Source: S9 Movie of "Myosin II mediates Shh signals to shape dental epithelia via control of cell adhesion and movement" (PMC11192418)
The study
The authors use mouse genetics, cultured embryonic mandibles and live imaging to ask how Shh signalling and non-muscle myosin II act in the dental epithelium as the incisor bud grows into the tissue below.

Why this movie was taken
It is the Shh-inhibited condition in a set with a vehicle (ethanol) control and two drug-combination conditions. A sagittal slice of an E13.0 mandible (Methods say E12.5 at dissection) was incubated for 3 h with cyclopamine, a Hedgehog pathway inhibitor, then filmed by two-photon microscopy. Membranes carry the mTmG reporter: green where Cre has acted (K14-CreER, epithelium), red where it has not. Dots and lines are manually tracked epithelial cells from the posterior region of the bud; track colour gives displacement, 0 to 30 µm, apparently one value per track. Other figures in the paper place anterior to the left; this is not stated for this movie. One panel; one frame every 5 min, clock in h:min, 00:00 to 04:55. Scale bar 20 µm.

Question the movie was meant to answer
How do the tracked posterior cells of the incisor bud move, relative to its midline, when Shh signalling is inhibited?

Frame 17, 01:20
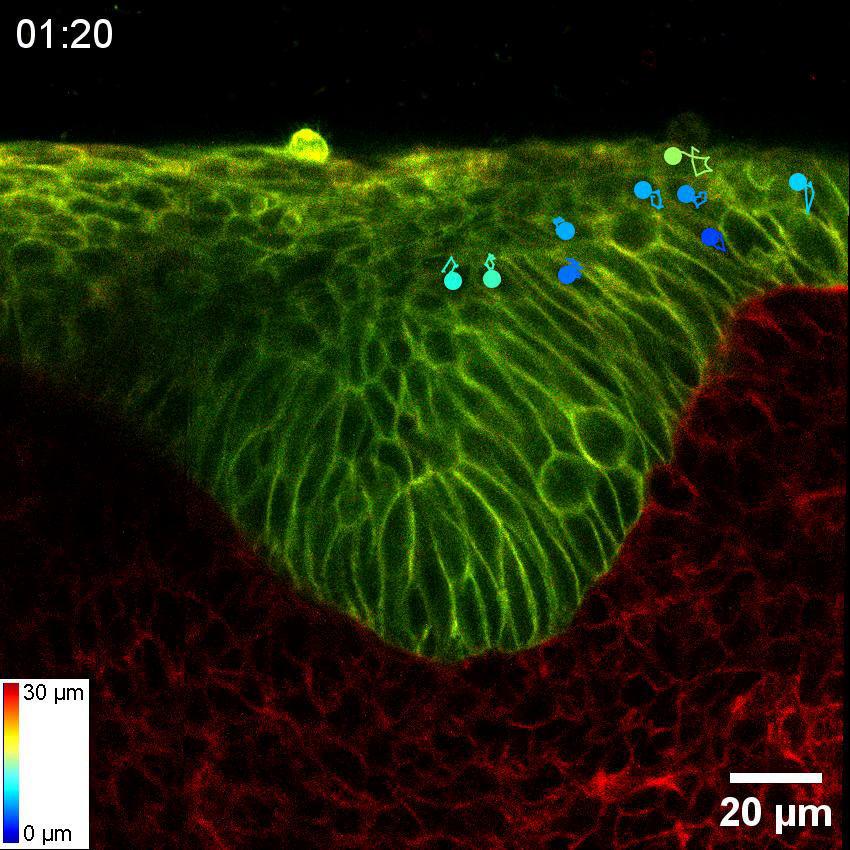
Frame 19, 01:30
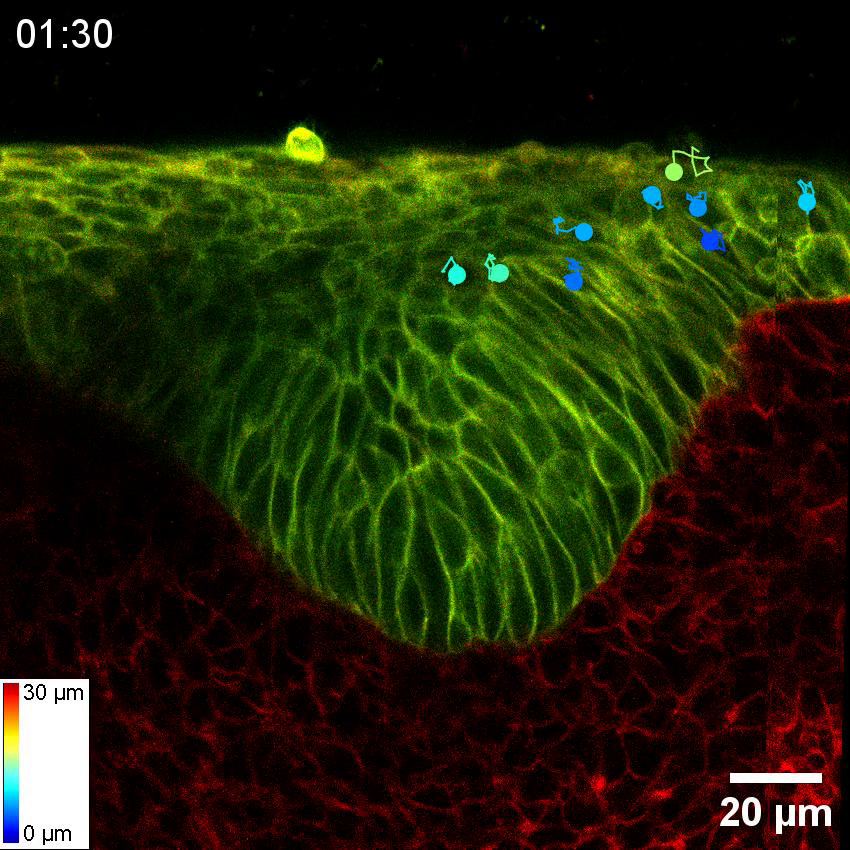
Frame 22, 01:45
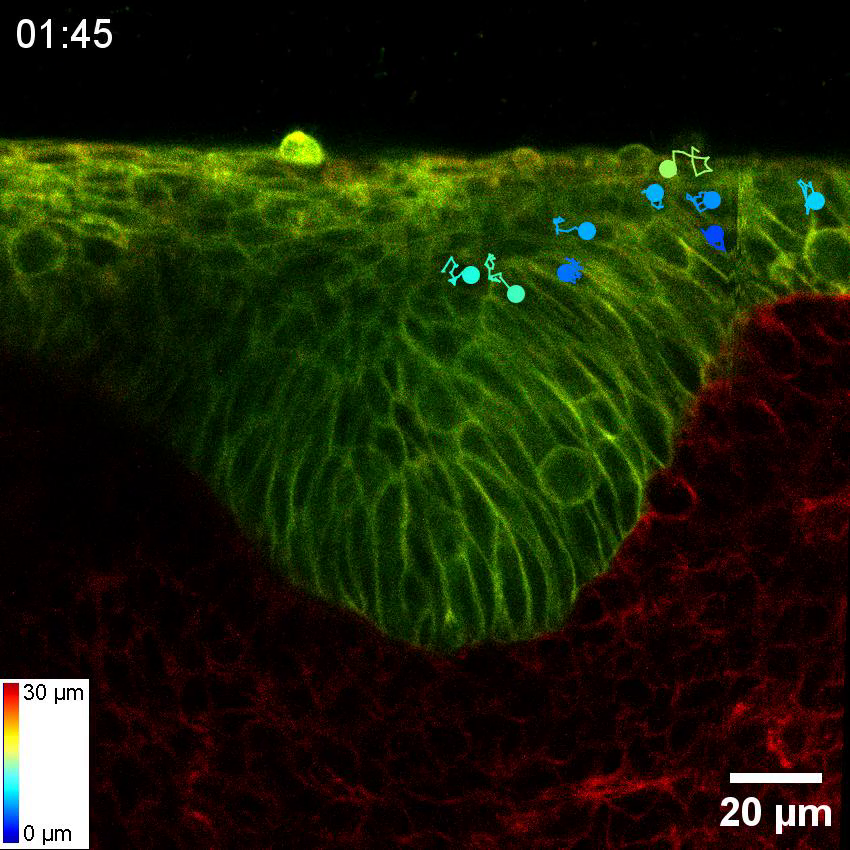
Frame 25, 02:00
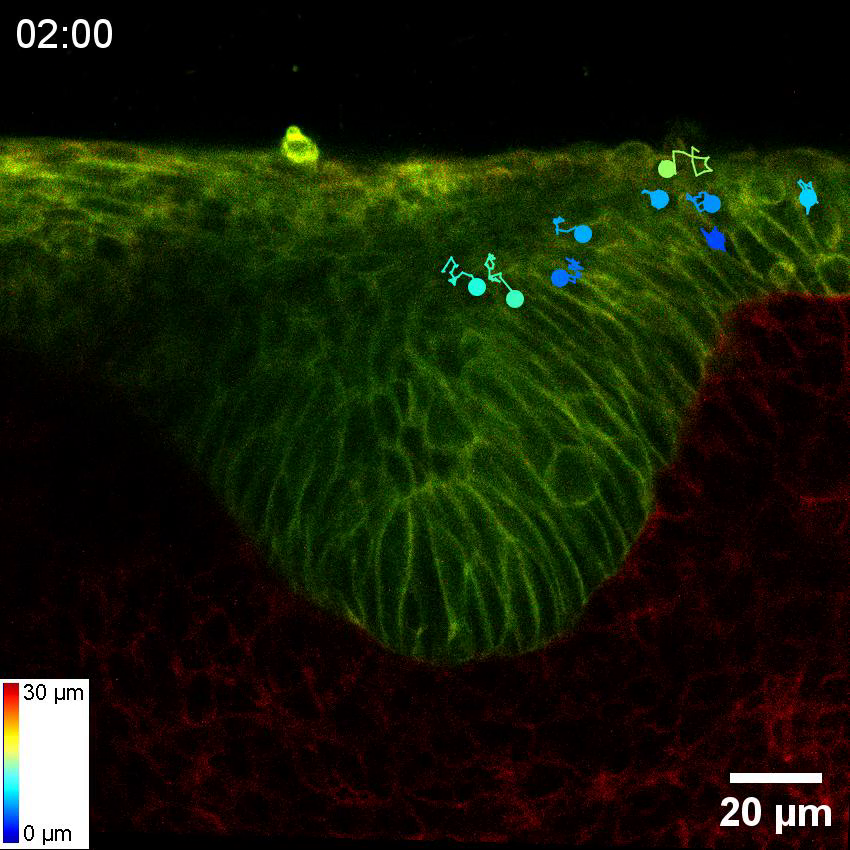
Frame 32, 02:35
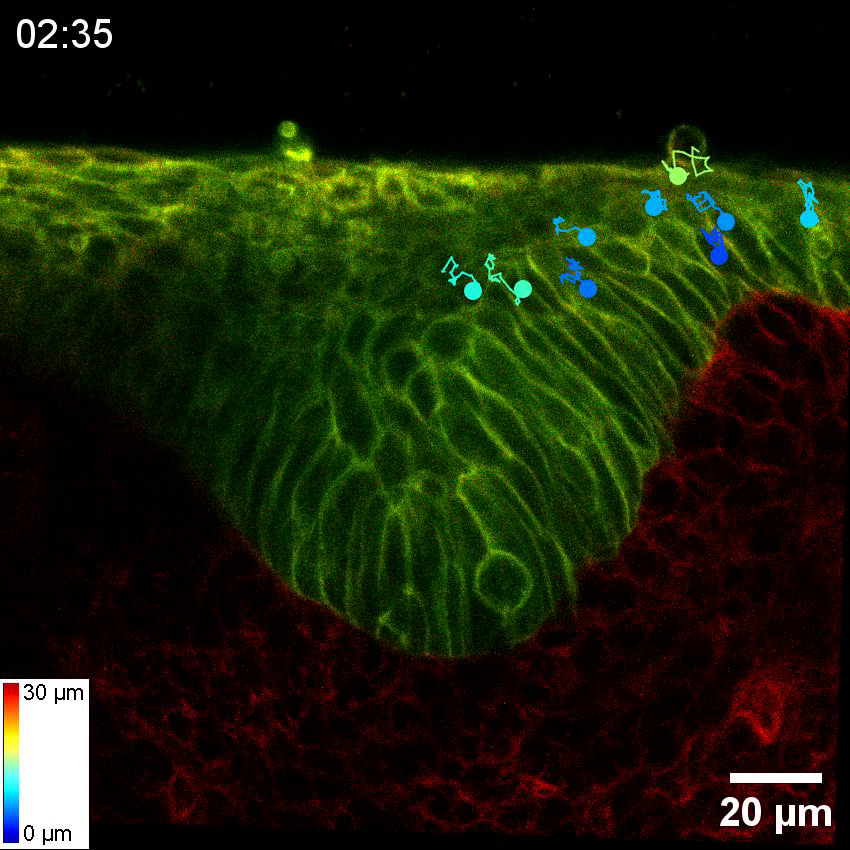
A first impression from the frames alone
The superficial posterior cluster spreads along the jaw axis while its cells close up in depth, the reverse of convergence. Seen in frames: two tracked cells that start side by side, about 9 µm apart, stay so until about 01:20. They then separate to about 14 µm by 02:20-02:35 and about 20 µm by 03:35. The gap narrows to about 16 µm at 04:15 and ends near 20 µm: one cell moves toward the midline and the other away. Over the movie the surface cell closes on the cell beneath it, from about 14 to about 4 µm, and the outward-moving cell closes on the deeper one from about 8 to 5 µm. My notes treated these tracks singly and missed the combined pattern. Inference: the group extends along the jaw axis and shortens in depth, as in radial intercalation or spreading. Shh inhibition could then redirect rearrangement, not just slow it. The epithelium there keeps similar thickness, so intercalation or out-of-plane motion is likelier than simple flattening. Distances are read by eye from the tracks.

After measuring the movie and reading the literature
Shh-blocked bud: five cells flatten, barely spread
In one mouse tooth bud with Hedgehog signalling blocked, two neighbouring cells drift from about 10 to 20 µm apart and their group of five tracked cells becomes shallower, while comparable groups in three other buds became deeper, but the group hardly lengthens along the jaw and neither the cause nor any change of cell layer can be tested.

As an incisor bud sinks, superficial posterior cells normally slide toward its midline. The first reader saw two neighbours part in the Shh-inhibited bud while cells closed up in depth, and proposed spreading in place of convergence. The decisive tests, 3D tracks and replicate buds, cannot be run: this is one optical section of one explant.

The distances are right. The pair goes from 9.8 µm to 20.9 at 03:35, dips to 16.0 and ends at 20.2; the surface cell closes on the medial one from 13.7 to 4.4 µm. The local cluster also becomes shallower: five cells have a depth stretch of 0.65 at frame 40 and 0.68 near the end, and omission of any one cell leaves it below 1 in 10 of 10 fits. The posterior five cells lengthen in depth in all three other movies (1.39, 1.46, 1.20). None of eight equal-depth pairs there doubles its distance, against one of two here. These comparisons favour the first reader and made me narrow my earlier dismissal.

Spreading along the jaw is not established. The cluster's stretch is only 1.06-1.09, and 1.00 in the lowest omission. Gaps on both sides of the pair close, the surface cell leaves the cell it started above, and the whole tracked row shortens 13%, mainly because medial cells move posteriorly. Adding the two medial tracks and omitting the surface cell brings depth stretch to 1.06. The effect is mostly late, after frame 35, when the image blurs and membranes at the markers come and go.

The simplest account is failed convergence. Midline-ward movement is seen in 2 of 7 cyclopamine tracks at frame 40 but 22 of 22 in the other three movies. The oral surface sinks about 5-7 µm while the three cells beneath sink 2-4 µm, and superficial tissue slides anteriorly over deeper tissue. That slide, present in all four movies, explains part of the closing but not the separation of a pair at equal depth. Chance selection of that pair (P 0.06-0.13 uncorrected) and hand-tracking errors remain open.

The paper plots these tracks in Fig 7l'' and reports inefficient movement, with backward movement in myosin II mutants and shallower, relatively wider cyclopamine buds. Earlier work showed pair rearrangement in normal molars, wide shallow cyclopamine buds and still-centripetal protrusions in cyclopamine-treated salivary placodes. What is left is in-plane shortening of five cells in one bud; its cause, and any change of layer, are untested.

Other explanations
1. True local reversal (depth shortening plus AP spreading, e.g. radial intercalation from Shh loss), about 0.15. For: depth 0.65 against 1.20-1.46 in 3 of 3 other movies; A-B doubling at equal depth; trend lasts from f17 to f44. Against: AP stretch only 1.06-1.09 with leave-one-out reaching 1.00; B-D and G-A gaps close; surface-B gap grows; one explant, five cells; no layer change visible. Tests needed (3D neighbour exchange, replicates) cannot be run.
2. Out-of-plane motion or manual-tracking slip, about 0.25. For: membranes at markers come and go, late blur, 3 µm z-step and manual TrackMate, A-B gap falls about 7 µm between f46 and f55 then regains about 6, and most depth shortening appears only after f35. Against: A-B trend is smooth over more than 2 h.
3. Rigid rotation or registration alone, about 0.05. For: surface sinks, registration wedges. Against: cannot double A-B while B-D shortens.
Selection of the most divergent pair contributes to all of these (P 0.06-0.13 before correction).

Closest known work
PMC11192418 (source, opened in passages): same movie; reports inefficient, less directed movement, not local depth shortening. Nearest.
PMC4784948 (passages opened): normal molar suprabasal cells intercalate with changing pair distances while the canopy contracts and thickens. Same: pair distances change; differs: untreated, tissue converges.
PMC4760321 (passages opened): cyclopamine molars shallower and wider, rounder suprabasal nuclei, unchanged proliferation. Same direction at tissue scale; differs: not this cell tracking in incisor.
PMC13682700 (passages opened): cyclopamine incisors shallower and wider at 24 h; no cell strain in passages found.
PMC7217937 (passages opened): cyclopamine reduces salivary invagination but protrusions stay centripetal, evidence against redirection, in another organ.
PMC4865533 (search listing only, a check, not opened): radial intercalation in Xenopus.
Left as new: an in-plane depth shortening of five superficial posterior cells in one cyclopamine incisor.

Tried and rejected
My first reading, that the depth effect vanished with the surface cell and the vehicle pair refuted the claim, was narrowed: it holds for the seven-track fit at f58 but not for the five-cell cluster, and the vehicle pair was not depth-matched. Phase correlation failed, replaced by template matching with overlays filled in. Colour tracker merged two vehicle and two calyculin A cells; the first pair was re-tracked, the second masked from f31; the o1/o2 pair in a check is a tracker failure and is unused. SC79 f58 fit (5 cells) and late red-o2 values not relied on. Thickness at x=640-680 in SC79 is a segmentation failure. Thinning at fixed columns does not separate conditions. Consecutive frames all differ, so no frozen frames.

